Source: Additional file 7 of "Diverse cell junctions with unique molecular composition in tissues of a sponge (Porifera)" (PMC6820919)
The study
The authors use antibodies, co-immunoprecipitation and microscopy to ask where focal adhesion proteins (vinculin, focal adhesion kinase, integrin-β) and the adherens junction protein β-catenin are found in juveniles of the demosponge Ephydatia muelleri, grown from gemmules.

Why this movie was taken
It accompanies a section asking whether focal adhesion proteins are involved in the behaviour of cells in the mesohyl, the three-dimensional, extracellular matrix-filled interior of the sponge. It is a time lapse of live cells in the mesohyl, in a single greyscale panel that looks like transmitted light, with no fluorescent marker visible. The species is most likely E. muelleri, but the sentence citing the movie also mentions another sponge, Oscarella pearsei. No drug treatment is stated for this movie. The file has 403 frames; the frame interval and total duration are not given and no clock is printed. Scale bar 25 µm.

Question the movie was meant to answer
What do the cells within the mesohyl do over time; do their positions, shapes or contacts with one another change, and if so, how?

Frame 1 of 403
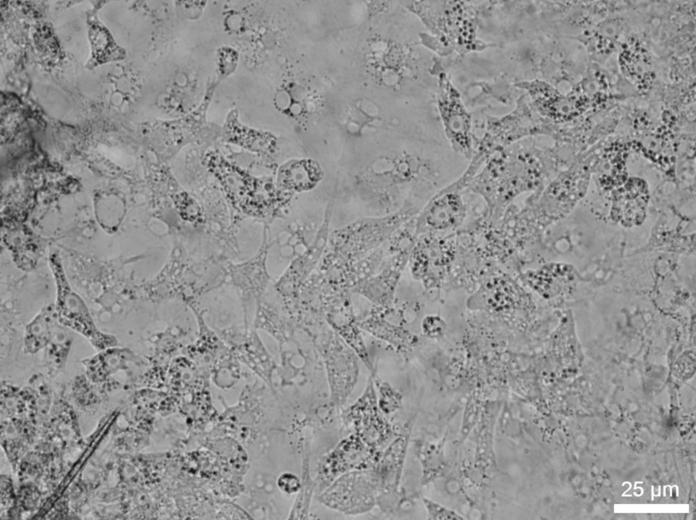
The mesohyl of this juvenile sponge, most likely *Ephydatia muelleri*, is a collagen-rich matrix sandwiched between thin epithelia and populated by cells that are not locked into a sheet. In freshwater sponges these include archaeocytes, large stem-like cells packed with inclusions and bearing a nucleus with a prominent nucleolus, along with their derivatives, such as skeleton-building sclerocytes. Such cells are known to crawl, carrying nutrients and spicules and supplying new differentiated cells.

Here many cells are loaded with dense granules, and several have a clear round nucleus with a central nucleolus, so they are probably archaeocytes. Some are elongated with drawn-out tips, as expected of crawling cells; others are compact, and a few small ones are round. Paler, finely granular cells stretch into long processes that touch neighbours, forming a loose network around cell-poor matrix. The isolated clusters of vesicles in the open areas are probably the perinuclear regions of very flat pinacocytes of the bordering epithelium. A needle-like spicule lies among crowded granular cells.

Polarised shapes suggest motility but cannot prove it. The movie tests whether these cells travel and exchange contacts, which bears on whether they need focal adhesion-like attachments to matrix or mainly grip each other. Without labels, it cannot show adhesion proteins directly.

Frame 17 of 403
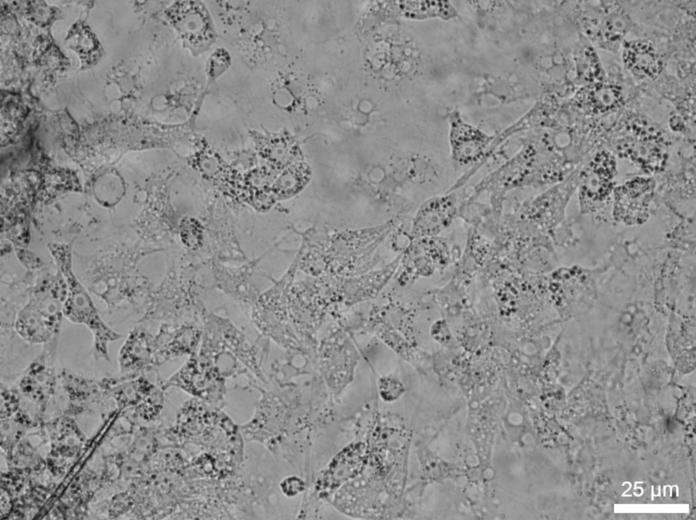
The mesohyl cells are crawling individually and swapping partners, so the polarised shapes seen at the start do reflect motility. The spicule and the vesicle clusters in the open areas barely shift, which rules out drift of the whole tissue and fits those clusters belonging to stationary pinacocytes.

Near the spicule, an elongated granular cell begins end-to-end with a compact, probable archaeocyte. The compact cell moves off, a gap opens, and the elongated cell's freed end splays into pointed tips while its far end hardly moves. Elsewhere the opposite happens: a separate granular cell closes on its neighbours and packs into a cluster. A spindle-shaped cell beside the pale network shortens into a compact wedge, as if drawing in its trailing end.

The paler cells also remodel their processes. Actomyosin contraction with short-lived adhesions probably drives this, but whether cells pull on matrix, pinacocytes or each other remains unresolved.

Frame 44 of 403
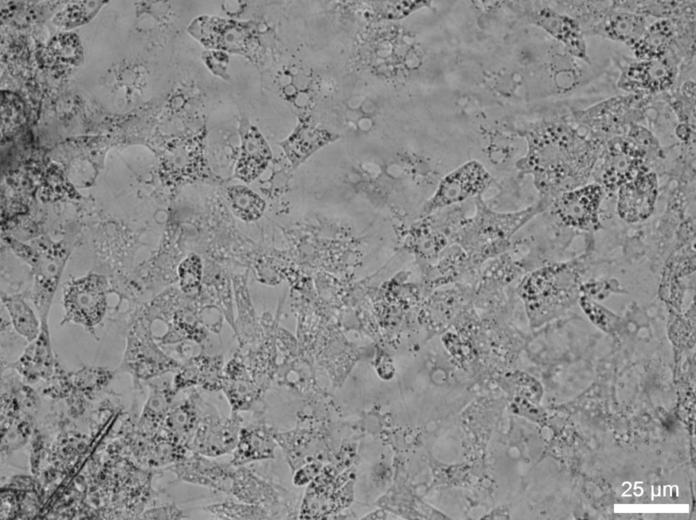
The mesohyl cells hold on to one another only briefly: the compact granular cluster in the upper tissue, which could have been a lasting aggregate, comes apart. Its cells first show separate outlines, then gaps open and one leaves with pointed ends, while the spicule and pinacocyte vesicles stay put.

The elongated cell near the spicule shows the other half of the cycle. It loses contact with its neighbour, its forked end narrows to a tapering tail, and the tail is gradually drawn in until the cell is compact and fringed with short spikes around a central nucleus and nucleolus, supporting its identity as an archaeocyte. Retraction toward a cell body that moves little suggests cortical contraction after adhesion is lost; the spikes may be retraction fibres or new protrusions.

A small cell also loses its long tether to a pale cell and joins a granular one. Such quick exchanges imply rapidly reversible adhesion, though not which molecules provide it.

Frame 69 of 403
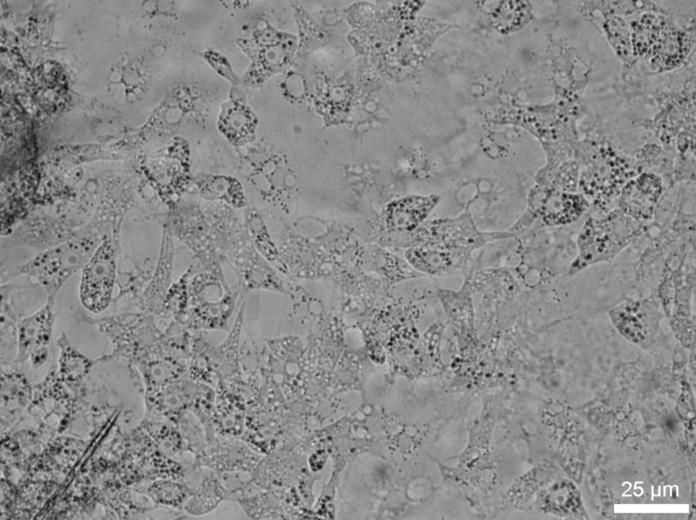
The mesohyl cells pass quickly from detachment back to polarised crawling, so a compact shape is a pause rather than an endpoint. The archaeocyte near the spicule loses its spikes, becomes briefly polygonal, then draws out a point on the opposite side, toward the pale network. Its nucleus follows the narrow tip by several micrometres while the rear stays rounded. The spikes were therefore more likely retraction fibres than new protrusions. The new tip may be gripping and pulling, probably through actin growth at the front and myosin contraction behind.

Cell pairs also split up and find other partners. Of two granular cells in the upper mesohyl, one moves up to a small spindle-shaped cell and the other stretches sideways onto a granular neighbour. Farther along, one member of a separating pair joins the large cluster while the other shortens into a wedge.

Concave free edges and a straight strand of pale cell suggest the network is under tension, implying contacts that hold load yet release.

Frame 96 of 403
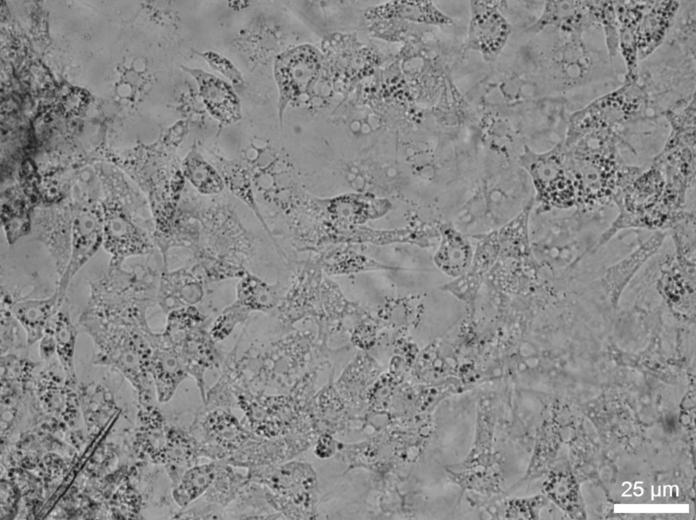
The mesohyl cells keep crawling after they touch, so contact serves as a place to slide along as much as a place to stop. The archaeocyte near the network follows its narrow tip, confirming that as its front, and comes nucleus-to-nucleus with another archaeocyte. Its rounded rear then tapers into a tail that shortens as the cell advances, while its neighbour develops a long tail still reaching the cells below. A lingering rear attachment, stretched and then released by myosin contraction, could produce this.

The granular cell joined end-to-end to the small spindle-shaped cell climbs alongside it, while the spindle cell barely moves. Either the spindle cell is anchored well enough to resist pulling, or the mover grips matrix or pinacocytes instead.

In the central group, an archaeocyte elongates as it moves away, and an elongated cell becomes compact. A thin, straight thread spans the widening gap beside that cell, probably a tether or retraction fibre under tension.

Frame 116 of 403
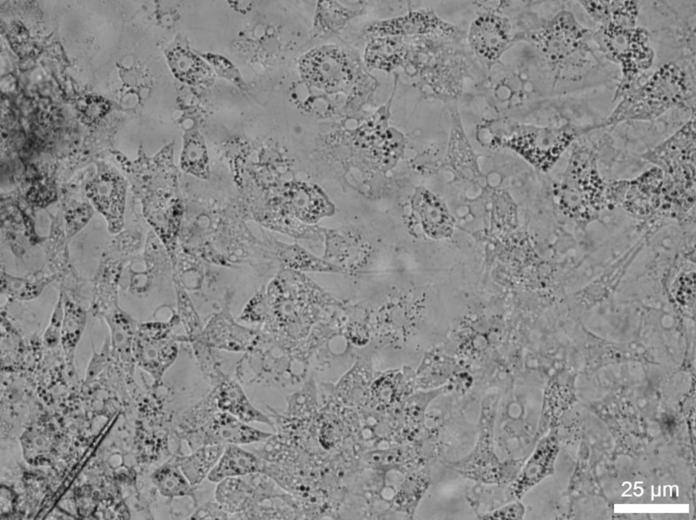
The mesohyl cells keep exchanging contacts while the spicule and pinacocyte vesicles stay put. The pale strand joining the central network to an archaeocyte shortens and disappears; the archaeocyte, left nearly isolated, still travels more than 10 µm, so a bridge to the network is not needed for crawling. It probably pulls on matrix or pinacocytes.

The granular cell climbing alongside the small spindle cell has now passed it and touches its opposite end, while the spindle cell remains nearly fixed, strengthening the case for firm anchorage.

Two clusters also break up. A dense granular cell leaves the upper group and advances roughly 15 µm, trailing a thin straight tether, and one of a tightly packed granular pair pulls away as a wedge. Cell–cell adhesion evidently yields, probably under actomyosin pulling.

One correction: the straight thread called a tether persists after the archaeocyte beside it leaves, so it is more likely a matrix fibre or stranded retraction fibre.

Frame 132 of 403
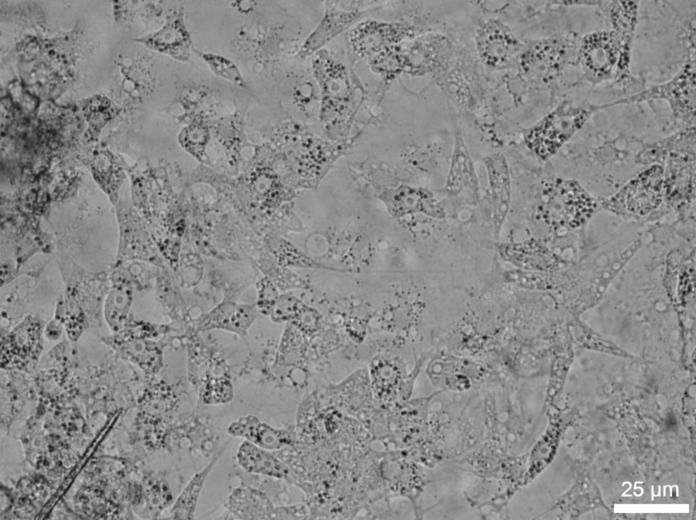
The mesohyl cells complete whole cycles of leaving, crawling and rejoining. The dense granular cell that left the upper group stretches sideways, loses its tether, then shortens and moves roughly 20 µm farther to join another granular group. The tether goes before the merger, so it was probably a rear attachment that gave way under contraction rather than a lasting bond.

The granular cell that passed the small spindle cell now pulls away and extends pointed tips, while the spindle cell again hardly moves.

Near the spicule, pale cell processes withdraw, and one matrix gap enlarges with smooth concave borders as the gap below narrows and an archaeocyte shifts between them. Tension in the pale network probably rounds these edges. On the opposite side, pale cells and a granular cell line up into a branching chain, so the network rebuilds elsewhere.

One slender cell has rounded up and stayed put; whether it is de-adhering, dividing or dying is unclear.

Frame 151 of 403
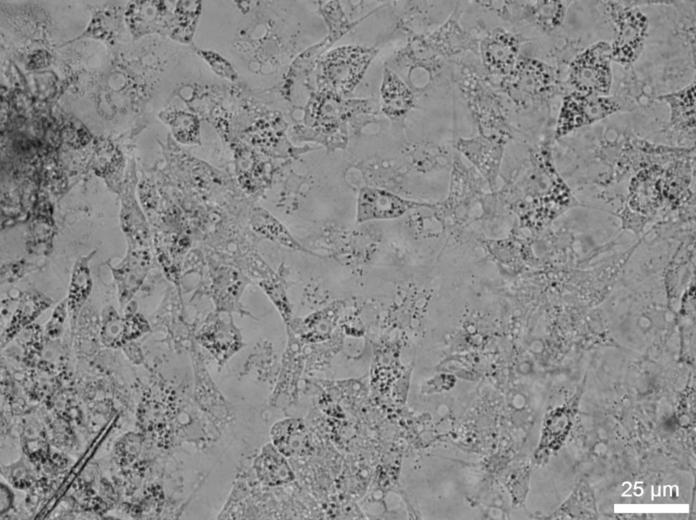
The mesohyl cells now show that the same kind of cell can lead with a broad front. An archaeocyte-like cell in the central matrix starts irregular, flattens its leading edge and advances about 10 µm, drawing its opposite end into a tail that still reaches the pale spindle cells. Earlier crawlers led with a narrow tip, so front shape probably follows local attachment rather than cell identity.

A granular cell peels off the upper group and moves about 10 µm into open matrix. Another loses its long bridge to a neighbour as an archaeocyte-like cell stretches to meet it, and a third elongates into the resulting chain.

The pale network is dismantled in places: its straight, three-armed junction spreads into a diffuse sheet, and the strut to the lower spindle-shaped cell disappears, probably because tension drops or anchors release. By contrast, two granular cells near the spicule shift but remain side by side, so some contacts outlast movement.

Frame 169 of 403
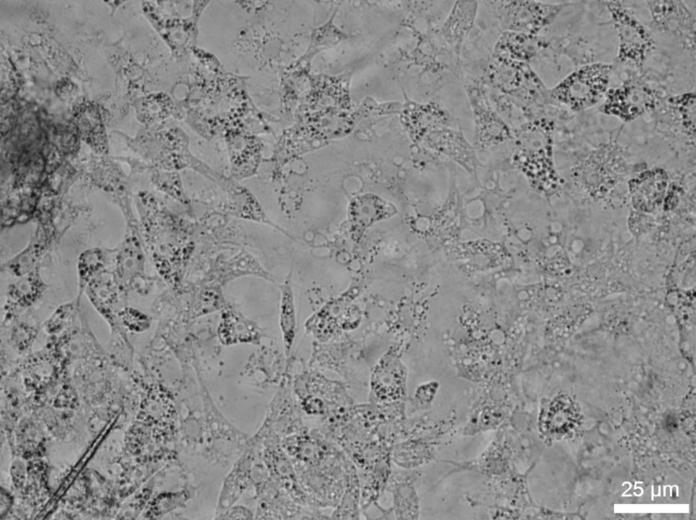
The mesohyl cells separate protrusion from travel: several reshape strongly while their bodies hardly move. The archaeocyte-like cell with the broad front loses its flat edge, then draws in its tail and breaks contact with the pale spindle cells. Its nucleus shifts only a few micrometres, so adhesion was probably released at both ends. A long granular cell in the open tissue likewise pulls in both tips to become a compact, spiky-edged cell, as the earlier archaeocyte did.

An elongated cell peels away from the side of the pale network as the neighbouring gap widens, becoming a straight spindle drawn out at both ends. That shape fits cortical tension held between two end attachments.

Other cells do travel. A dense wedge-shaped cell slides about 15 µm beneath an archaeocyte, keeping contact while changing sides. The granular cell that left the upper group advances about 10 µm, and a pale process then reconnects it. Near the spicule, the lasting pair begins to loosen as its archaeocyte shifts toward a granular cell curling over to meet it.

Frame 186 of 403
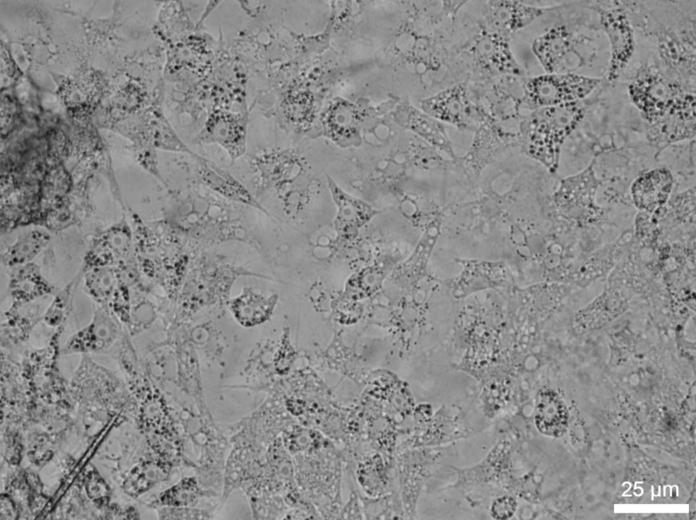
The mesohyl cells now show that load-bearing attachments can hold and then give way quickly. The straight spindle beside the pale network stays stretched at first, then loses its upper attachment, draws in that tip and shortens as its body moves roughly 15 µm toward the lower group. This supports the idea of tension between two anchors, with actomyosin probably pulling the freed rear forward.

Near the dense tissue mass, cells withdraw from around a pale strand and a matrix gap opens, leaving the strand long, thin and straight down to a granular cluster. It probably bears tension as the cells separate. A neighbouring angular cell rounds up as the pale arch beside it dissolves.

Partners also change: the dense cell of an upper pair joins another granular group, while its former partner settles against the cell below. A central archaeocyte-like cell loses its old tip and extends a new one in another direction. By contrast, the isolated spiky cell becomes smoother and oval with little travel, so losing spikes alone does not start crawling.

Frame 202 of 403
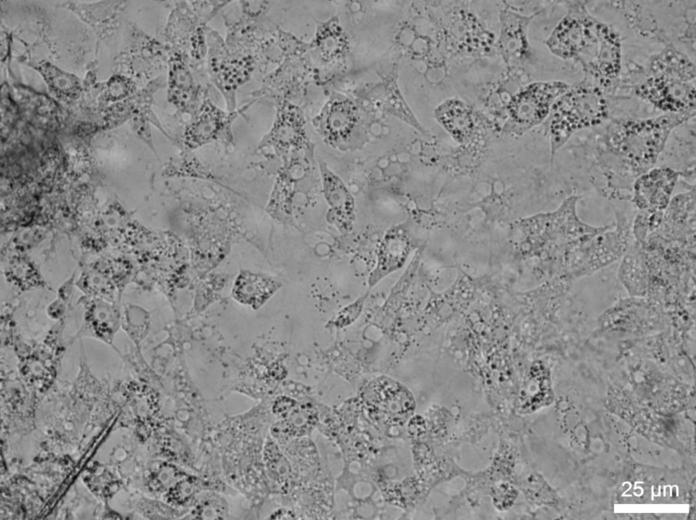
The mesohyl cells now show that a pale strand can fail without its surroundings collapsing. The long strand below the dense tissue mass thins and then disappears, so two matrix gaps become one, yet the gap's far borders hardly move. The strand therefore probably carried only modest tension, or the neighbouring cells are anchored elsewhere. The granular cells it reached meanwhile close the cleft between them and pack together, while the nearby straight spindle shortens into a wedge with a thin trailing process.

In the upper mesohyl, two stacked granular cells swivel around each other until they lie side by side, never parting. Their contact probably slides or renews piecemeal rather than breaking outright. Beside them, a long curved cell closes against its neighbour and the gap between them narrows sharply.

In the centre, an archaeocyte moves upward while its connection to a small granular lobe stretches into a narrow neck. Whether that lobe is its own rear or a second cell is unclear. The isolated compact cell becomes angular but travels only a few micrometres.

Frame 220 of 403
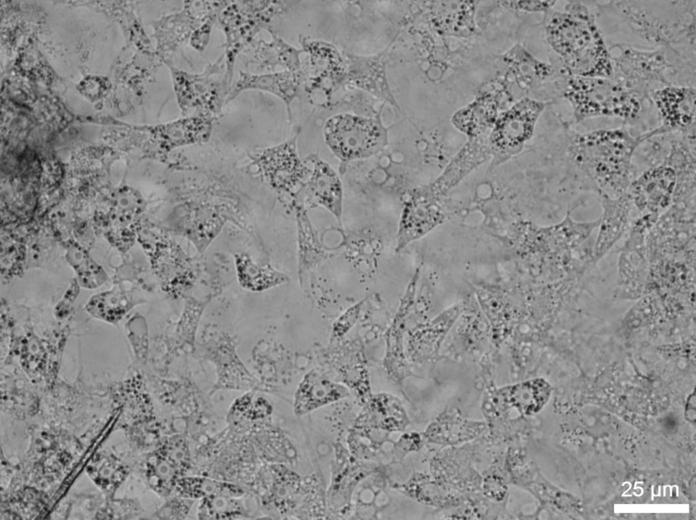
The mesohyl cells are both cutting and building links, and a new link can precede movement along it. The central archaeocyte keeps advancing until its neck to the small granular lobe parts. The lobe stays behind as a compact spindle, so it is probably a second, better anchored cell, though a shed fragment of the first is not excluded. The archaeocyte travels roughly 10 µm farther, and a broad pale process extends from a granular pair to meet it. That pair is itself new: its archaeocyte has left the group on one side and packed against a cell on the other.

Beside the dense tissue mass, a pale process spans the matrix to a granular cell. The bridge then straightens as that cell elongates and shifts several micrometres toward the mass, which fits actomyosin tension across a fresh, load-bearing contact, although the cell could be crawling along it.

The isolated compact cell becomes a crescent without travelling far, its concave edge suggesting contraction between two fixed tips.

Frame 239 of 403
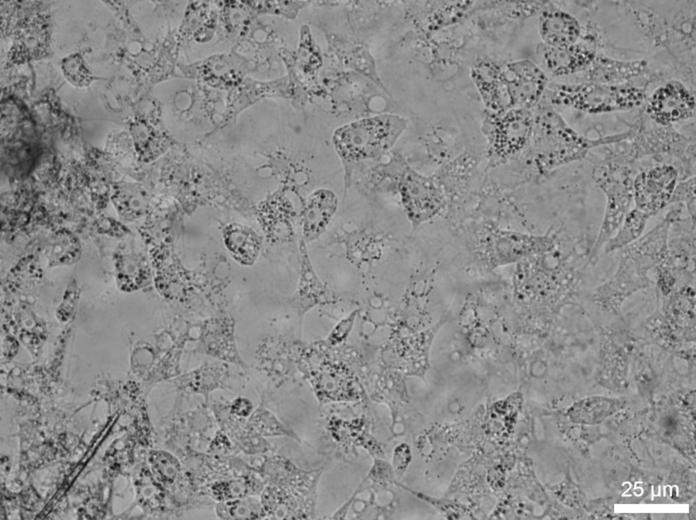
The mesohyl cells shorten as links release, and the isolated compact cell finally travels. It unbends from a crescent into an oval, its nucleus coming into view, and moves roughly 10 µm toward the central granular pair. This fits a held tip letting go, with cortical contraction probably rounding the body.

The granular cell bridged to the dense tissue mass becomes compact and shifts about 10 µm toward it while the bridge thins and vanishes. Thinning during approach weakens the idea of this strand as a simple tow-line, since the cell may also grip matrix or pinacocytes. The long pale strut below the upper granular group fades too, and the cell at its far end draws in its points.

New contacts form meanwhile. A granular cell leaves its isolated position below the mass and packs alongside an elongated neighbour, and the upper group tightens into a trio. Another granular cell moves toward that trio, trailing a straight process, probably a rear attachment under tension.

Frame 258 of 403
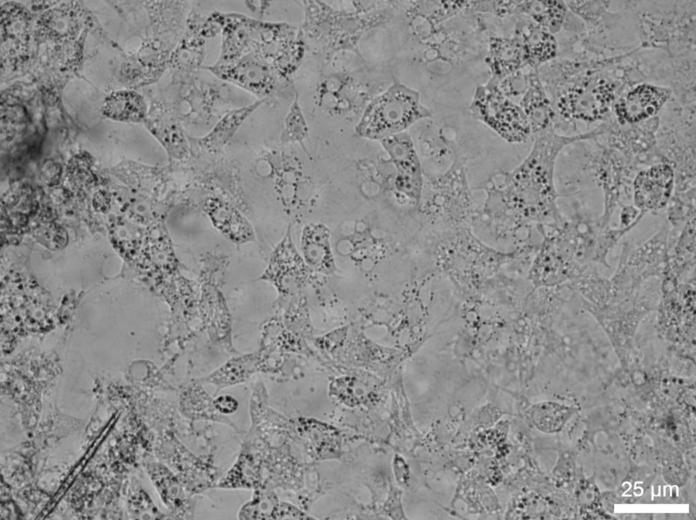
The mesohyl cells keep sorting into new groups, and matrix opens where they part. An archaeocyte beside the dense tissue mass narrows into a wedge with its tail still attached, then draws in the tail and rounds into an oval roughly 12 µm away. A smooth-edged matrix gap extends between it and the mass, probably shaped by tension in the cells around it. Just below, another archaeocyte loses the cleft to its neighbour, and the two pack into a continuous column with their nuclei close together.

The isolated compact cell reaches the central granular pair, but the contact is brief: it elongates and backs off as the pair shifts the other way. In the upper centre a second archaeocyte draws in its tail and advances about 13 µm, then gains an end-to-end partner. That partner is the archaeocyte that had parted from the small lobe; it narrows and stretches up to meet the other.

Not every cell is on the move. To the far side of the upper group, a large granular cell shifts only 1–2 µm while its neighbours change shape, so it is probably firmly anchored.

One correction: the cell thought to be trailing a rear attachment toward the upper trio now moves away from the trio while keeping that arm, so the arm is better read as a lasting anchor.

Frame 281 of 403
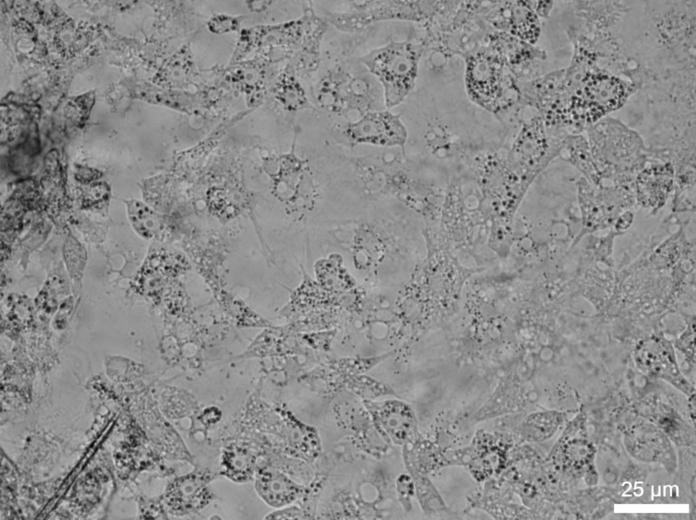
The mesohyl cells beside the dense tissue mass undo their recent grouping, so close packing here is reversible, not stable adhesion. The archaeocyte column first develops clefts, then splits into separate cells. One presses back against the mass, a smaller one is left as a wedge in the matrix, and the large lower archaeocyte becomes compact. Just above, the archaeocyte that had left the mass reverses and returns roughly 15 µm to it, so the mass both loses and regains cells. A pale, finely granular cell also emerges from it as a teardrop with a thin tail.

The pale sheet between the neighbouring matrix gaps holds on to the mass while the column divides, then lets go and retracts its tip, merging the gaps. This order suggests an anchor released under actomyosin tension.

In the upper centre, the archaeocyte and its end-to-end partner shift upward over similar distances until their junction narrows almost to a point. The partner may be towed or may be following under its own traction. In the upper group, one granular cell separates while two others pack together.

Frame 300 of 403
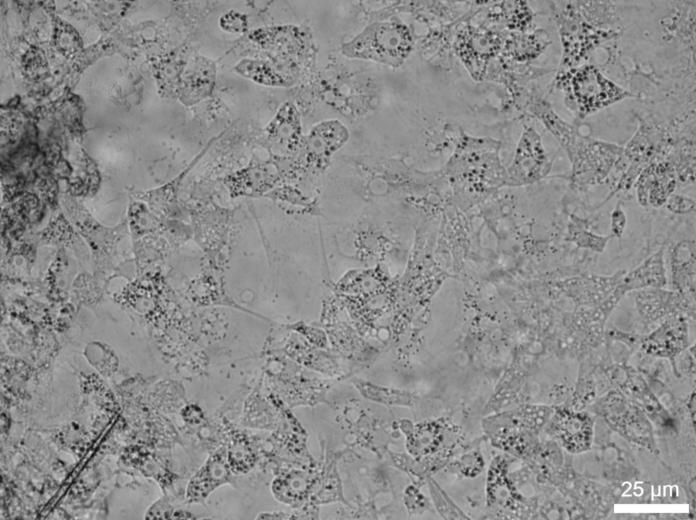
The mesohyl cells part and regroup again, and this shows that the upper archaeocyte's partner can crawl unaided. Their pinched junction breaks and the partner veers off roughly 20 µm, packing with a granular cell coming down to meet it and another from the pale network, while the archaeocyte moves the other way. The partner can therefore generate its own traction once freed, although whether it was towed earlier stays open.

Beside the dense tissue mass, the pale sheet edging the matrix narrows into a strand with a triangular base, as if cortical tension were gathering it between anchors. Below it, a granular process spreads from the mass and meets the network, dividing the gap that had just merged and leaving it a smooth, rounded lower border. The granular cell that returned to the mass is absorbed into its outline.

In the upper mesohyl, a long granular column splits, and one archaeocyte becomes compact and roughly triangular. A thin thread now spans the central gap; it could be a tether or a matrix fibre.

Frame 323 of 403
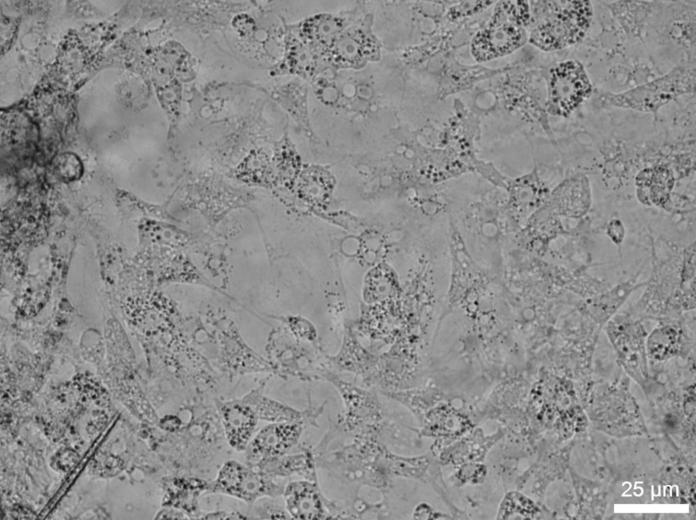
The mesohyl's pale, finely granular cells can travel too, rather than only remodelling a fixed network. Beside the dense tissue mass, one first rounds into a teardrop, then becomes a spindle and moves roughly 15 µm toward the spicule tip. There another pale cell stretches out to meet it, and the two form a long end-to-end column. The matrix channel behind it lengthens with smooth edges, which fits tension in the cells bordering it.

Nearby, a granular cell narrows into a wedge whose tip lines up with a persistent thin thread. That makes the thread a likely load-bearing tether, although the cell could be following a fibre. The pale strand with a triangular base disperses, so that link was temporary.

In the upper mesohyl, an archaeocyte and a granular cell approach each other, meet end-to-end, then pack into a compact group. The roughly triangular archaeocyte does the reverse, losing its neighbour and pointed tip and rounding up, probably by cortical contraction after release. The central trio closes its cleft, then stretches into a row: cells can rearrange while staying in contact.

